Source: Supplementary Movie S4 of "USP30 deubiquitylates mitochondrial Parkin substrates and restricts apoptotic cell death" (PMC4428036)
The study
The authors work with cultured human hTERT-RPE1 cells overexpressing YFP-Parkin, and use siRNA to deplete USP30, a mitochondrial enzyme that removes ubiquitin, to ask how ubiquitin at mitochondria relates to cell fate under different drugs.

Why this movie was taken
It tests the response to ABT-263 (10 µM), a BH3-mimetic drug that binds anti-apoptotic BCL2-family proteins. Four panels, labelled in the frames: NT1 (non-targeting siRNA, top left), U30D1 (USP30 siRNA D1, top right), Epox (epoxomicin, a proteasome inhibitor, bottom left; presumably given together with ABT-263, siRNA not stated), U30D3 (a second USP30 siRNA, D3, bottom right). siRNA was given 72 h before the drug. Grey is YFP-Parkin; pink/magenta is DRAQ7, a dye that cannot cross intact membranes and so marks dead cells. Live imaging, 20x objective, one frame per 30 min, printed clock 00:00 to 12:00 (hours:minutes). No scale bar is visible in the frames.

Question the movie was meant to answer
Do the cells change in appearance or take up DRAQ7 during ABT-263 treatment, when, and does this differ between the four panels?

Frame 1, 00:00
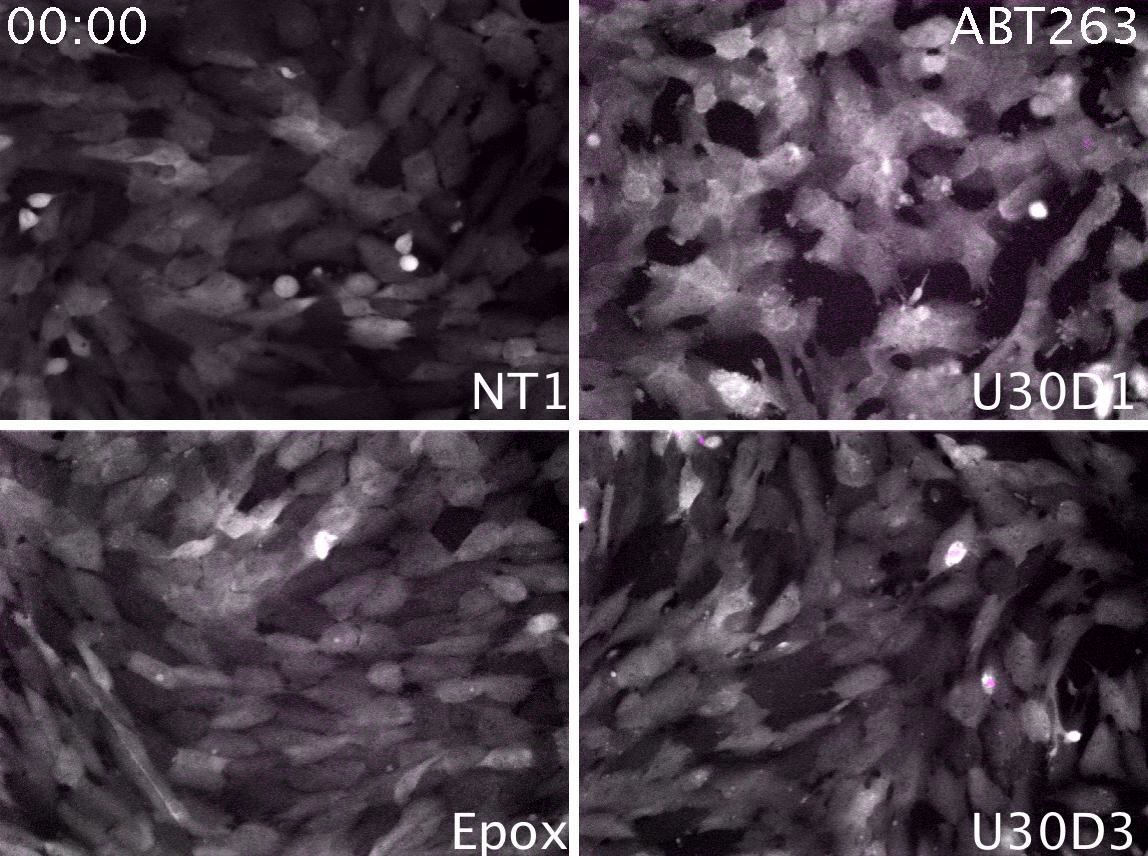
The RPE1 cells carry the machinery for mitochondrial apoptosis, held in check by BCL2-family proteins. From other work, BCL-2, BCL-XL and BCL-W restrain BAX and BAK from permeabilising the outer mitochondrial membrane; ABT-263 occupies their BH3-binding groove, and freed BAX/BAK can then release cytochrome c and activate caspases. Many cells survive the drug because MCL-1, which it binds poorly, still guards them. USP30 sits on the same outer membrane and strips ubiquitin, partly opposing Parkin, so the experiment asks whether its loss lowers this threshold. Epoxomicin, by blocking proteasomal degradation, tests a broader ubiquitin disturbance.

At the start, most cells are alive and attached: they are spread or spindle-shaped and exclude DRAQ7. YFP-Parkin is diffuse through the cells, as expected when mitochondria are polarised and Parkin is not recruited, although this magnification could miss modest recruitment. NT1 and Epox cells form nearly continuous layers, with a few rounded bright cells that may be dividing or detaching. The U30D1 cells already differ, being broader, ragged-edged and separated by gaps, probably from 72 h of knockdown, an siRNA-specific effect or uneven seeding. U30D3 cells look closer to control, with a few DRAQ7-positive dead cells, so later death must be judged against each panel's own baseline.

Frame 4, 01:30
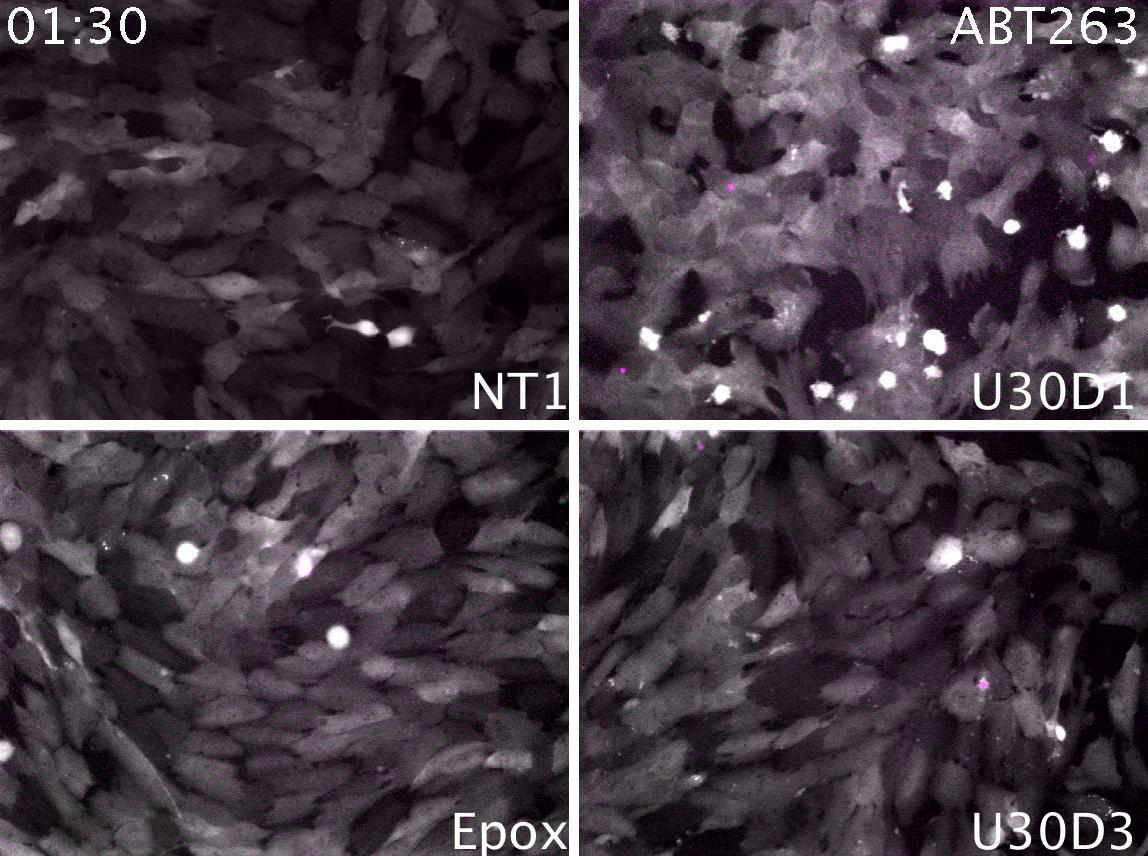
In the U30D1 panel, cells have begun to collapse in a way typical of apoptosis. At least two break into blebs by 00:30 and are compact by 01:00, then about a dozen more collapse by 01:30. A long cell beside the gap pulls in its ends and becomes a compact, irregular body, and a bright spread cell shrinks similarly. Caspase-driven actomyosin contraction and loss of adhesion probably cause this, with compaction concentrating the YFP-Parkin signal. Most of these cells show no clear DRAQ7, consistent with still-intact membranes, though very bright YFP could mask weak dye. Many neighbours stay spread, so cells probably differ in how close they are to the BAX/BAK threshold.

NT1 cells are still dividing: a round cell splits into two by 00:30, and its daughters seem to respread by 01:30, so some rounding at the start was mitotic. The few smooth, round Epox cells could be mitotic or dying. U30D3 cells show little new collapse, so USP30 loss alone does not yet explain the U30D1 response, given that panel's abnormal start.

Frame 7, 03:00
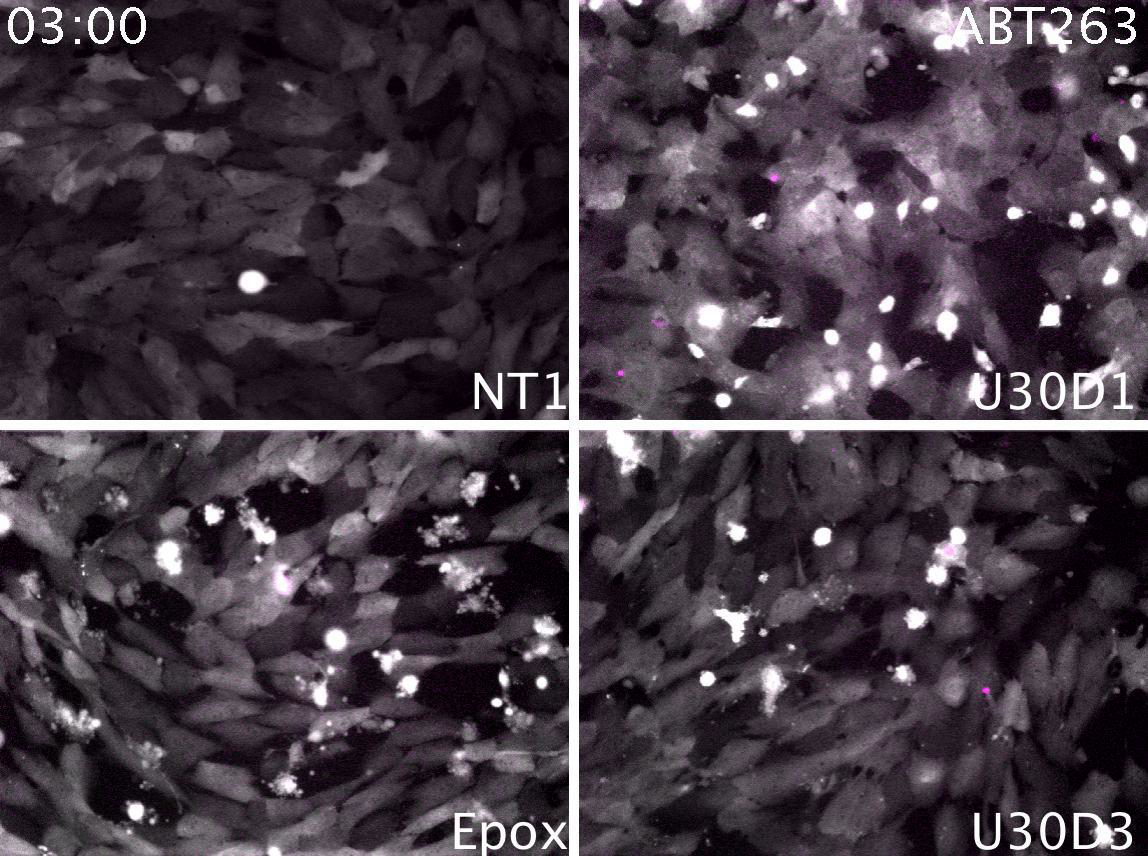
Apoptotic collapse now spreads beyond U30D1, while control cells largely resist the drug. In U30D3, several cells shrink into compact bodies by 02:30 and about ten have done so by 03:00. A second USP30 siRNA thus sensitises cells too, though later, so my earlier caution weakens: an effect specific to D1 is less likely to be the whole explanation. U30D1 cells keep collapsing one by one.

Epox cells die most abruptly: one blebs at 02:00, then many break into clusters of fragments by 03:00, opening gaps in the layer. Proteasome block probably stabilises pro-death proteins such as NOXA, which counters MCL-1. One smooth round Epox cell persists throughout, perhaps arrested in mitosis because cyclin B is not degraded.

NT1 cells show only isolated rounding; one round cell at 02:30 seems to have respread by 03:00, suggesting mitosis. Most collapsed cells still lack visible DRAQ7, so shape change precedes membrane rupture.

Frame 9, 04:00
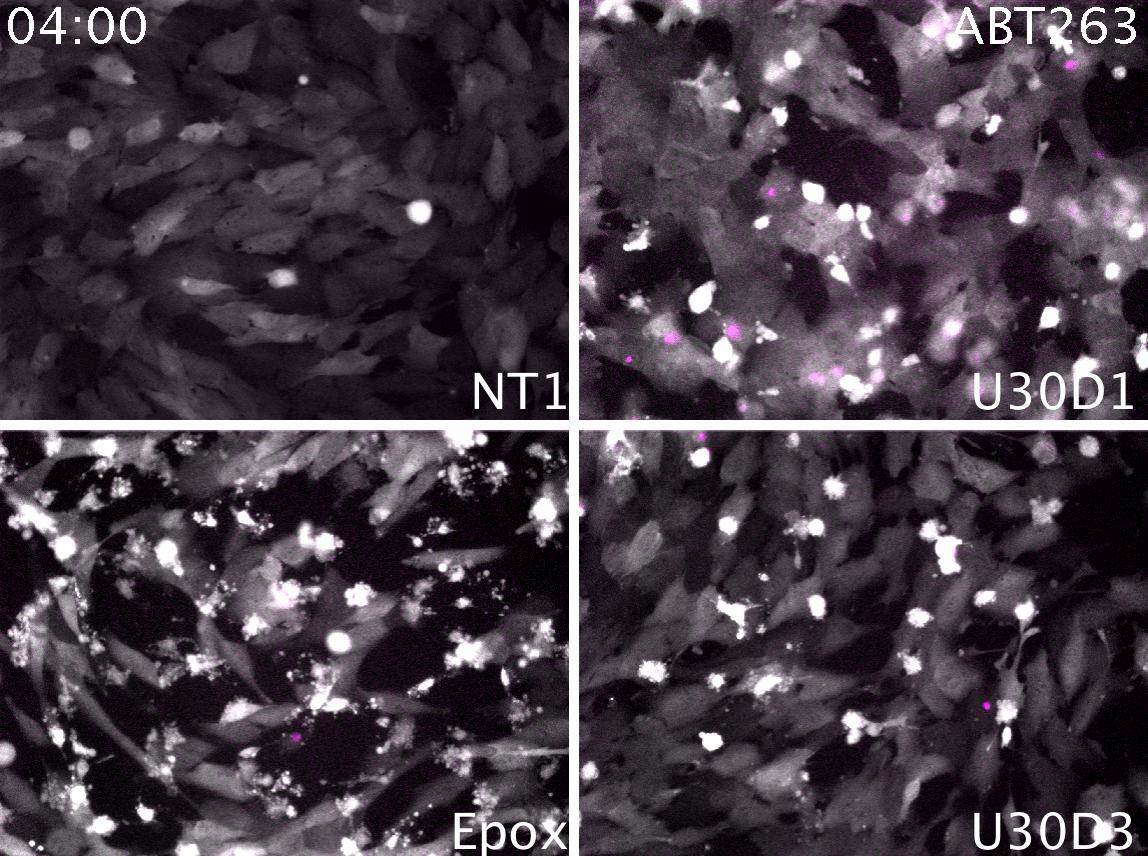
Death now reaches its later stage in U30D1. DRAQ7-positive cells rise from about four at 03:00 to roughly ten, many next to or within clusters of collapsed cells. Several are soft, dim bodies rather than compact, bright ones, which suggests that apoptotic cells are losing membrane integrity and leaking YFP-Parkin, or lifting out of focus. The culture has no professional phagocytes, and although epithelial cells can engulf dying neighbours in other systems (PMC5712531), the corpses here stay in place, so this is probably secondary necrosis, about two hours behind the first collapses.

Epox cells still die fastest: fragment clusters now cover much of the panel and the surviving cells stretch thinly across the gaps, yet very few take up DRAQ7, so most fragments probably remain sealed. The round cell persists. U30D3 roughly doubles its collapsed, blebbing cells to about twenty, some trailing retraction fibres, but most cells stay spread.

NT1 cells keep cycling: the round cell at 03:00 divides by 03:30 and another rounds up by 04:00. The drug alone is therefore not yet killing or visibly arresting them.

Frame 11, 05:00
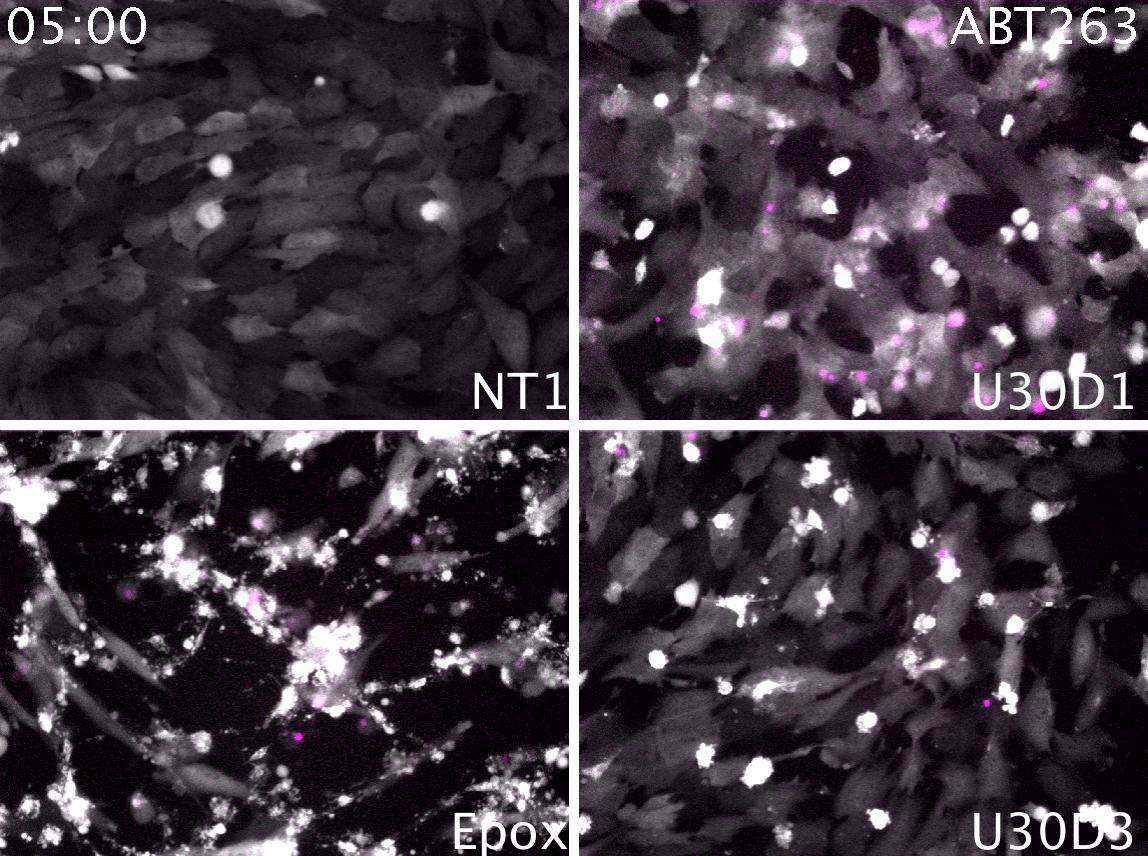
Epox cells now go from fragmenting to losing the layer altogether. Survivors thin into strands, and apoptotic debris is drawn into cords and clumps, probably as contracting cells lose adhesion and drag attached fragments. DRAQ7 appears in about half a dozen bodies where there had been one or two, so secondary necrosis starts here too, roughly two hours after the mass blebbing. The persistent round cell is still smooth at 04:30, but a large bleb cluster occupies its site at 05:00. It may have burst there, or neighbouring debris, which is being drawn to the same clump, may have covered it, so its fate is not certain.

U30D3 shows how fast each cell commits: a few in the lower layer are spread at 04:00, burst into blebs by 04:30 and are mostly compact by 05:00. DRAQ7 remains sparse there, while in U30D1 it more than doubles to about twenty-five bodies.

NT1 cells stay largely confluent, with two new round cells, probably mitotic. One edge cell has fragmented, so ABT-263 alone may kill the occasional control cell.

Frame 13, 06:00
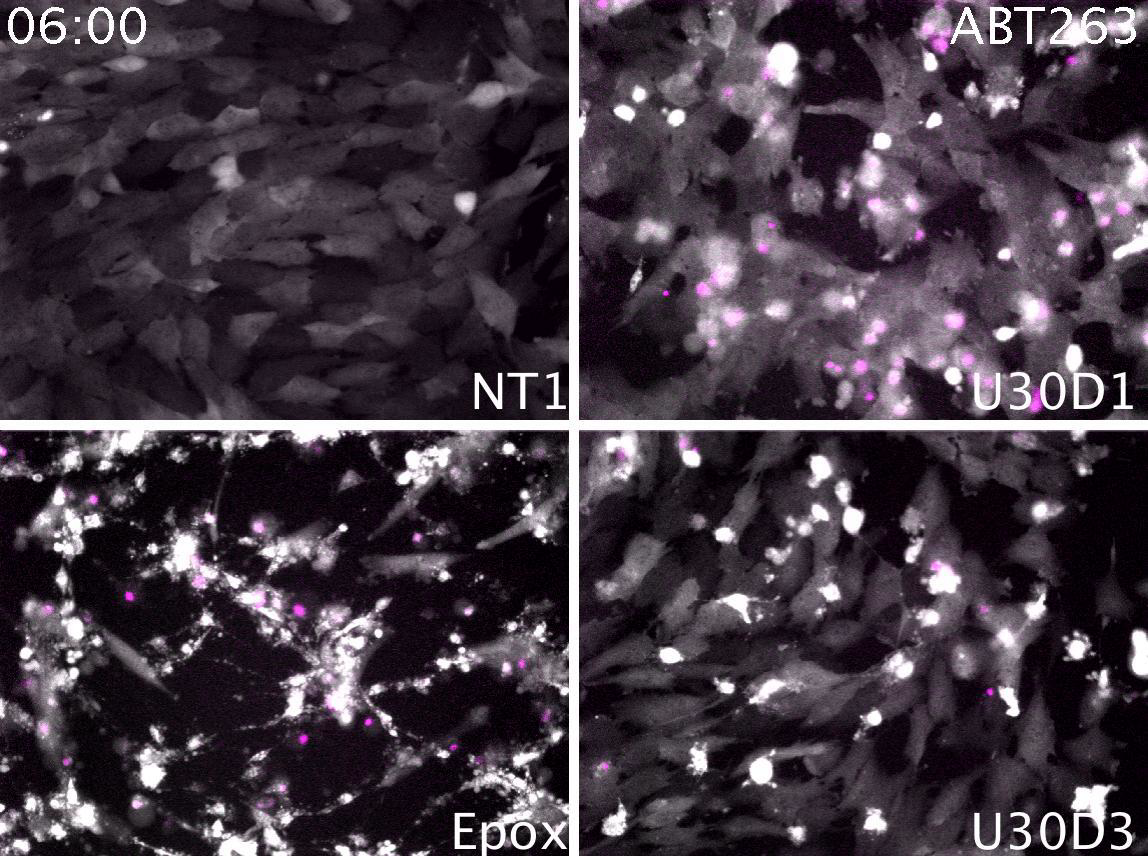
The Epox cells now move from fragmenting to rupturing. DRAQ7-positive bodies roughly double or triple, to well over a dozen. A faint, halo-like body beside the central debris cord becomes a small, intensely stained spot by 05:30, as expected when a leaky membrane lets dye bind condensed chromatin. The largest bleb cluster dims and loosens, consistent with YFP-Parkin leakage, though dispersal could contribute. Late survivors still die by apoptosis: one elongated lower cell blebs by 05:30 and is a compact cluster by 06:00, while a nearby spindle cell persists.

In U30D1, DRAQ7-positive bodies rise to about thirty, and cells around the centre pull back or are lost, merging gaps into a wide clearing. U30D3 adds a few collapses, mainly near its edges, but has only about five DRAQ7-positive bodies, so its cells still lag in rupture as well as commitment.

NT1 cells complete the cycle under the drug: one round cell splits by 05:30 and its daughters are flattening by 06:00. The layer remains free of obvious DRAQ7.

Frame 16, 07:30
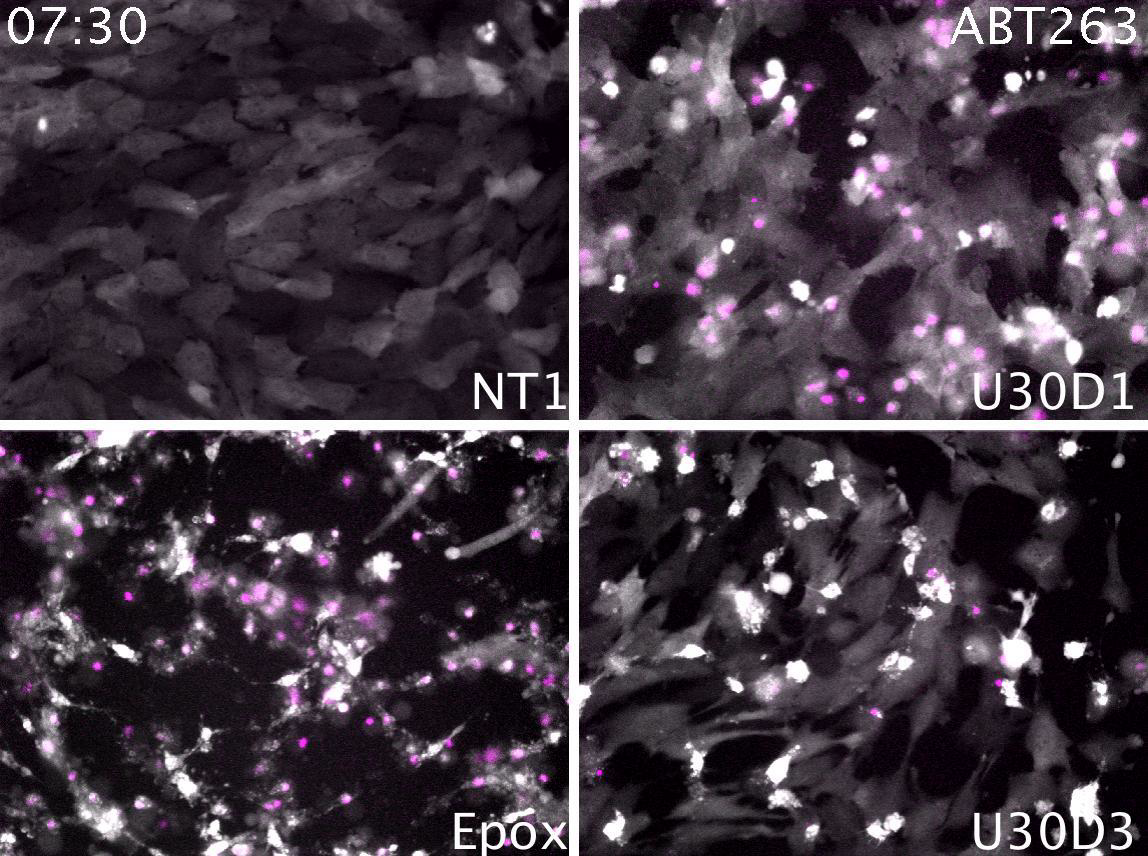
Secondary rupture is now overtaking new apoptosis in Epox: DRAQ7-positive bodies rise severalfold while fragment clusters lose YFP-Parkin signal, consistent with leaking corpses. The last adherent cells still die quickly. One spindle cell is a compact cluster by 06:30, and another, still elongated at 07:00, has blebbed by 07:30; two long cells persist.

In U30D1, DRAQ7-positive bodies reach perhaps 45. A large, smooth round cell blebs by 07:00 and shrinks by 07:30, yet many cells stay spread and keep shifting their edges, closing some gaps and opening others. The earlier clearing was therefore partly movement, not only loss.

U30D3 cells keep collapsing, and gaps open as survivors thin or retract. DRAQ7 remains sparse, so many corpses probably still have sealed membranes.

NT1 cells still cycle: one rounds at 06:30, is paired by 07:00 and is respreading by 07:30. A neighbour near the upper edge instead breaks into a bleb cluster, so occasional control death continues.

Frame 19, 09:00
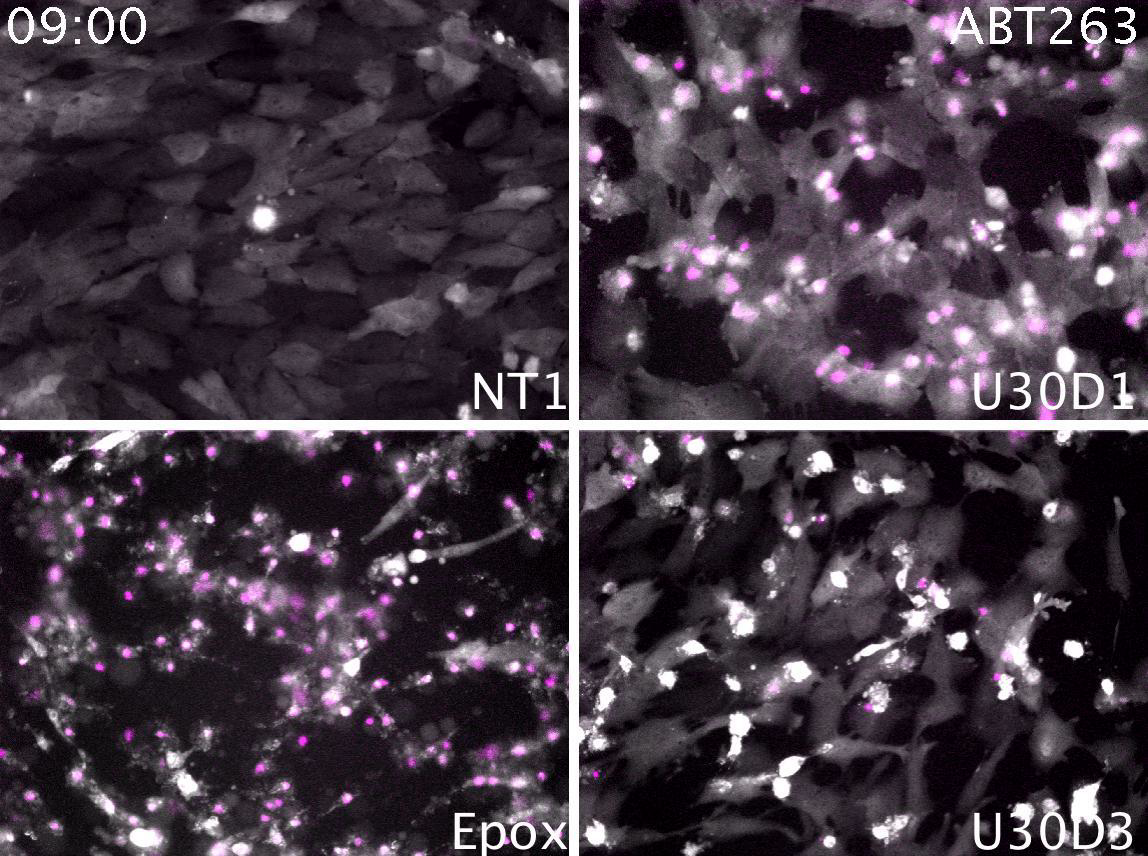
Death is still a minority event in NT1, but apoptosis now strikes inside its layer. A central cell blebs by 08:00 and is a compact, smooth body with small fragments by 08:30, while its neighbours stay spread around it. It excludes visible DRAQ7 at 09:00, so its membrane probably remains sealed. A faint DRAQ7 spot does appear near the upper edge by 08:30, close to where a cell had broken up by 07:00, so a control corpse may be starting to leak. Small paired cells near the lower edge suggest division continues.

U30D3 cells keep committing one at a time: new bleb clusters and compact bodies appear, and survivors narrow as gaps widen. DRAQ7 stays sparse, so rupture still trails collapse by hours.

In U30D1, DRAQ7-positive bodies rise by about a third, with a few fresh collapses. Surviving cells crawl, bridging the upper central gap while another opens toward the lower left; corpses shift too, probably carried on or pushed by them.

Epox is mostly corpses: one bleb cluster loosens into swollen, rounded vesicles, as osmotic failure might produce. Two elongated cells still hold their shape beside it, but one becomes thinner and the other carries a DRAQ7-positive spot over its widest part from about 08:00. That spot could be its own nucleus or a corpse lying on it, so shape alone does not prove these cells alive.

